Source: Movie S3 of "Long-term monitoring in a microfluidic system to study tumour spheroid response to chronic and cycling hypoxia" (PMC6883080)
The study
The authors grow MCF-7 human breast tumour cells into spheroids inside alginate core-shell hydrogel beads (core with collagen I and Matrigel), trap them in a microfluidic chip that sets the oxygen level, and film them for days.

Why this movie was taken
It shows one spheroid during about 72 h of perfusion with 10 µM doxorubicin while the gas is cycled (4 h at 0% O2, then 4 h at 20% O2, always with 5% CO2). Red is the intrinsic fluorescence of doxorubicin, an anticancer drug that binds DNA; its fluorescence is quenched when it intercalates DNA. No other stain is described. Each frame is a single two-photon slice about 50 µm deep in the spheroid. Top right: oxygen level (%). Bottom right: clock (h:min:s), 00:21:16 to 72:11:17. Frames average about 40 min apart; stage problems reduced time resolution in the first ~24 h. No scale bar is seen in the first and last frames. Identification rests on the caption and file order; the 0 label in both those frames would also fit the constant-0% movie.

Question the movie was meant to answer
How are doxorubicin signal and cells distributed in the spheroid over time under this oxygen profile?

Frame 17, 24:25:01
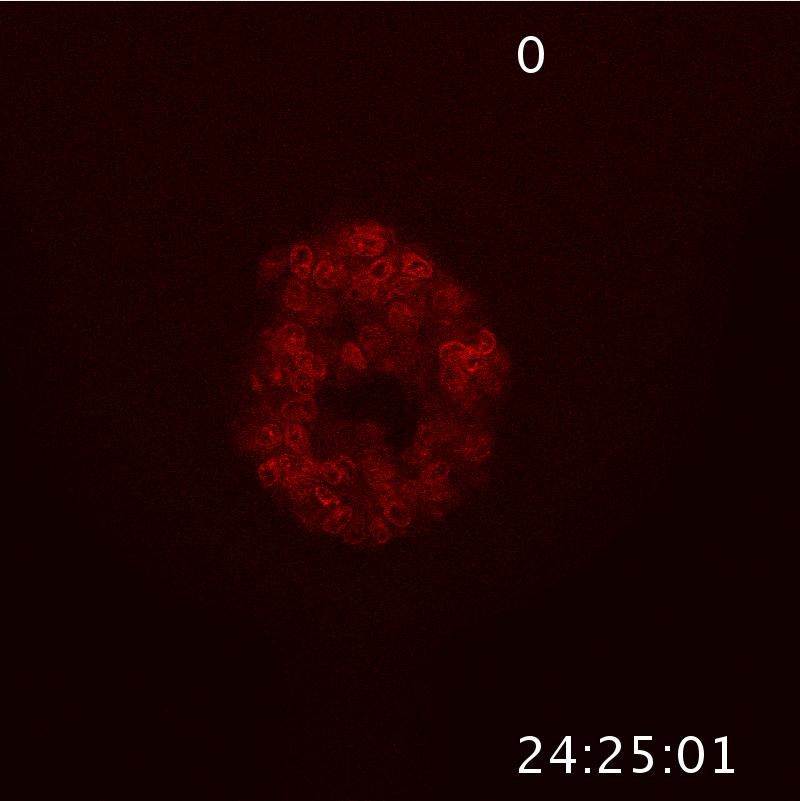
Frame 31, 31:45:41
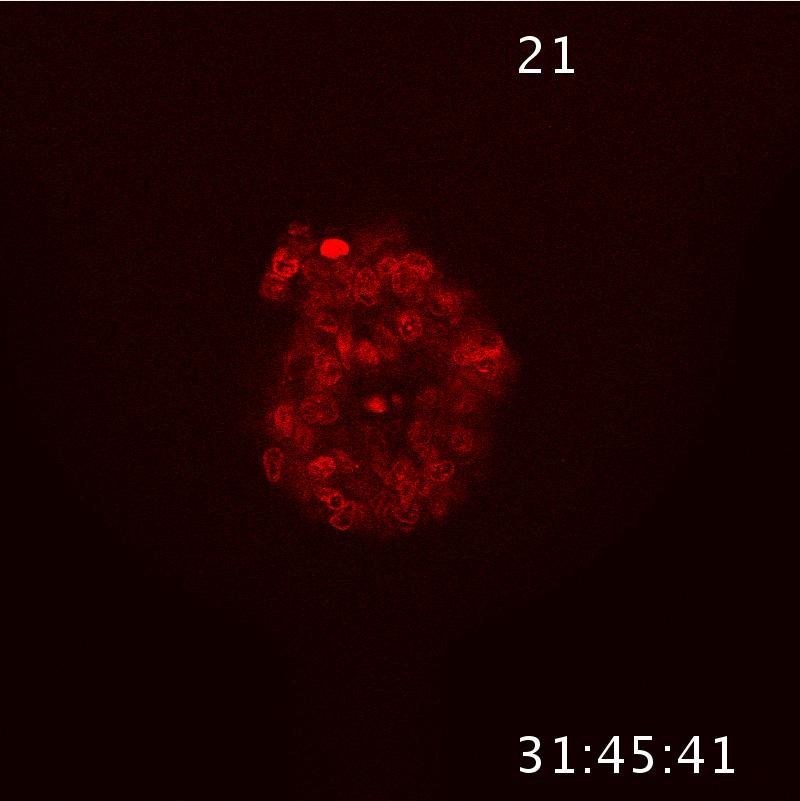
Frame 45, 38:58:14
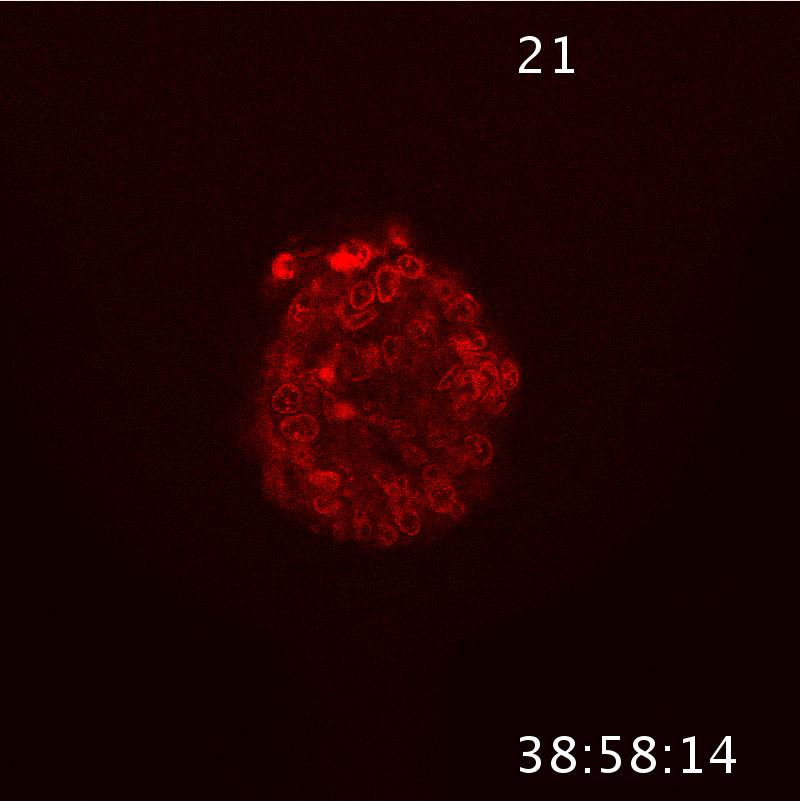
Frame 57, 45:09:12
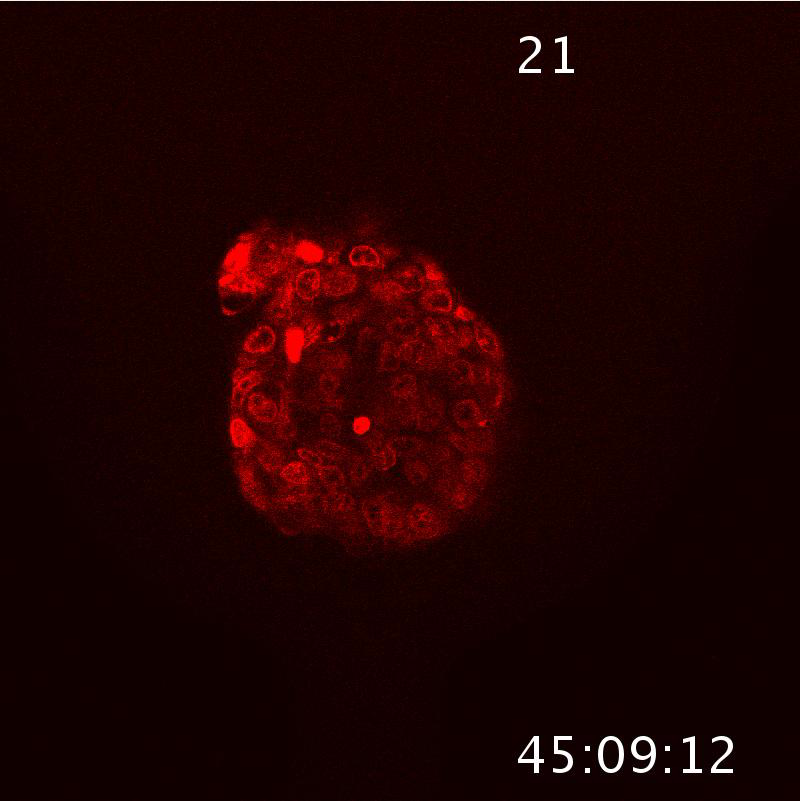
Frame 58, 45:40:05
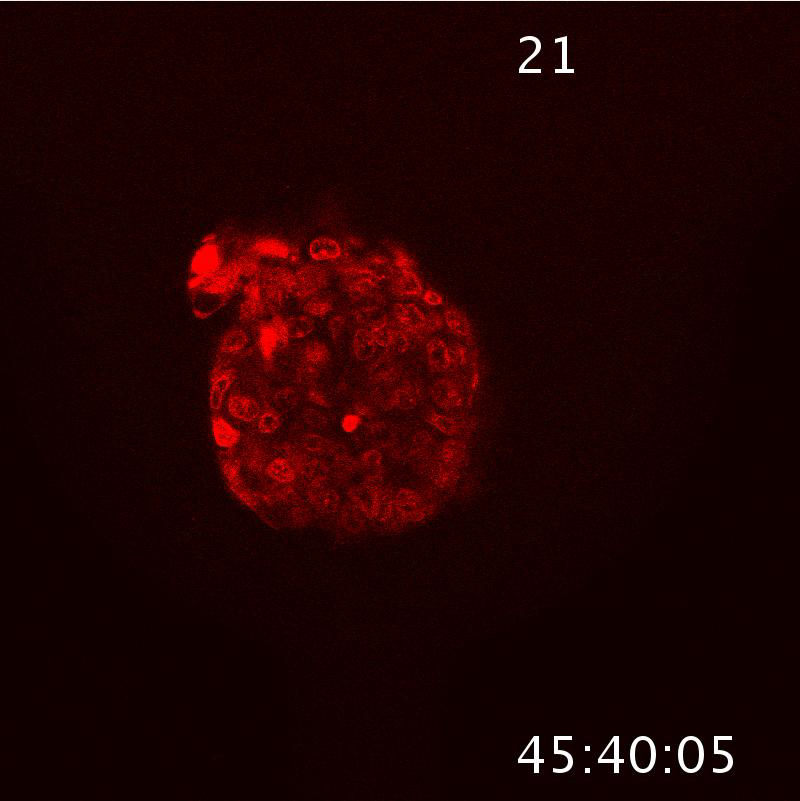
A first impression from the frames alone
The oxygen-driven volume swing fades as drug-filled cells accumulate. Seen and measured in the notes: swings of 12-17% around 30 h fall to about 3% by 70 h, while the strongly filled share rises to about a sixth of the section. Inference: fewer cells can swell and recover, so swing size might report living tissue without a stain. The loss of swing seems larger than the filled share alone would predict, which could mean that many ring-bearing cells are already metabolically impaired. Rotation, tilt, stiffening or adaptation to repeated hypoxia are alternatives.

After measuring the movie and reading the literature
Oxygen-driven swelling fades in one drug-treated spheroid
One breast tumour spheroid in doxorubicin swelled without oxygen and shrank when oxygen returned, but did so less and less over three days; whether the drug caused this is not settled.

What could not be tested comes first. No drug-free cycling record reaches 72 h, no other movie combines cycling oxygen with drug, and nothing here measures viability, respiration or three-dimensional volume. The cause of the fading is therefore open.

The fading itself is real in this one spheroid. It swells in each oxygen-free spell and shrinks when oxygen returns. Corrected for growth, the section swings by about 11-13% at 36 h and about 4% at 67 h, for every usable segmentation and with the outgrowth removed. A decaying oxygen response fits better than a constant one, with a half-time near 20-23 h. The decline is uneven: windows give 12.2, 8.5, 5.5, 7.7, 4.7%, and internal texture still expands by 13.5% at 43 h before falling to 4% at the end. Around 45-48 h other cells enter the slice. The two constant-oxygen drug movies have no matching swing above about 2%.

The link to drug-filled cells is only partly supported. Bright pixels reach about 17% while the swing falls by about two thirds, and they are still about 1.5% when it has begun to fall. A looser brightness cutoff gives 49%, so the mismatch depends on what counts as filled.

The published plots pull both ways. In Fig. S3, read by hand, the oxygen response of three treated spheroids falls from 8.1 to about zero by 25-40 h. The three drug-free spheroids hold at 3.1-3.6 to 29 h but then give 1.0 with an error of 1.0. Time on chip is thus not excluded. In Fig. 4g the mean of five treated spheroids is 4.7% at 28 h and 3.4% at 59.5 h once growth is corrected, a much milder decline than in this movie. Drug-free spheroids in Fig. 2b and in three of four Movie S1 traces keep their swing, but only for 30 h.

My inference, at about 35%, is that doxorubicin gradually disables reversible volume control. It is known to depress respiration in melanoma cells. Adaptation or stiffening with time, a changing slice, and confinement are serious rivals. The authors say doxorubicin enlarges swelling, which fits the early cycles; they do not discuss the later loss, and I found no paper that does (searches 22-24, 28, 29, 33, 34). The authors' own z-stacks, spheroid by spheroid, beside a 72 h drug-free control with a viability dye would decide it.

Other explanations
1. Time on chip, adaptation to repeated hypoxia or stiffening, without drug: about 30%. For: the drug-free S3 mean also weakens late; 1 of 4 S1 traces weakens. Against: 3 of 4 S1 traces and the Fig. 2b mean hold over five cycles, but only to 30 h and with other gas profiles.
2. Slice change, rotation or brightness shifting the edge: about 15%. For: different cells enter at 45-48 h; flow rotation up to 7 degrees; single slice. Against: all usable thresholds agree, and the last two half-cycles are best registered (0.86, 0.91) with the smallest strain apart from -3.6% at 39-40 h.
3. Confinement or a size ceiling in shell or trap: about 15%. For: peak areas level off (68.6, 70.4, 76.6, 82.1, 85.6, 87.2 thousand px); the paper says shells may restrain swelling. Against: treated spheroids in S3 reach about 150% without a plateau yet lose their swing.
4. Filled cells simply stop contributing: about 5%. For: same direction in time; large share at the loose cutoff. Against: magnitude at the strict cutoff; excluding filled pixels barely changes strain (+4.7 against +4.2%), though this flow test is noisy.

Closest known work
PMC6883080 (source, opened): reports the swing and plots data in which fading can be seen; does not state or analyse it. This is the nearest paper.
PMC12889691 (opened by passages, preprint): metabolic deprivation impairs ion pumps and swells core cells in spheroids; same mechanism family; returned passages have no oxygen cycling, drug or fading.
PMC7193165 (opened by passages): doxorubicin lowers respiration and mitochondrial DNA in mouse melanoma cells, less so in hypoxia; no volume data.
PMC4888651, PMC13139614, PMC7708487 (abstract openings only): label-free OCT readouts of spheroid drug response or death, and cell-volume control in spheroids; none described there uses an oxygen-driven swing.
Left as new: the measured decay of the swing in one treated spheroid, and the unremarked loss of oxygen response in the treated group of Fig. S3.

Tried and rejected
Threshold artefact: six variants agree, except that background+30 undersegments the dim first block. Outgrowth: removed, same trend. Growth: corrected, still fades. Oscillation made by the pipeline: absent in constant-oxygen movies, with one -1.9% window in S5 setting the noise floor. Went against my first reading and lowered it: Fig. 4g after growth correction fades little from 28 h, and drug-free spheroids in S3 also weaken late under two of three measures. Quadrant strain maps were too noisy to locate the loss. Single-cell volumes were not attempted because the slice changes.

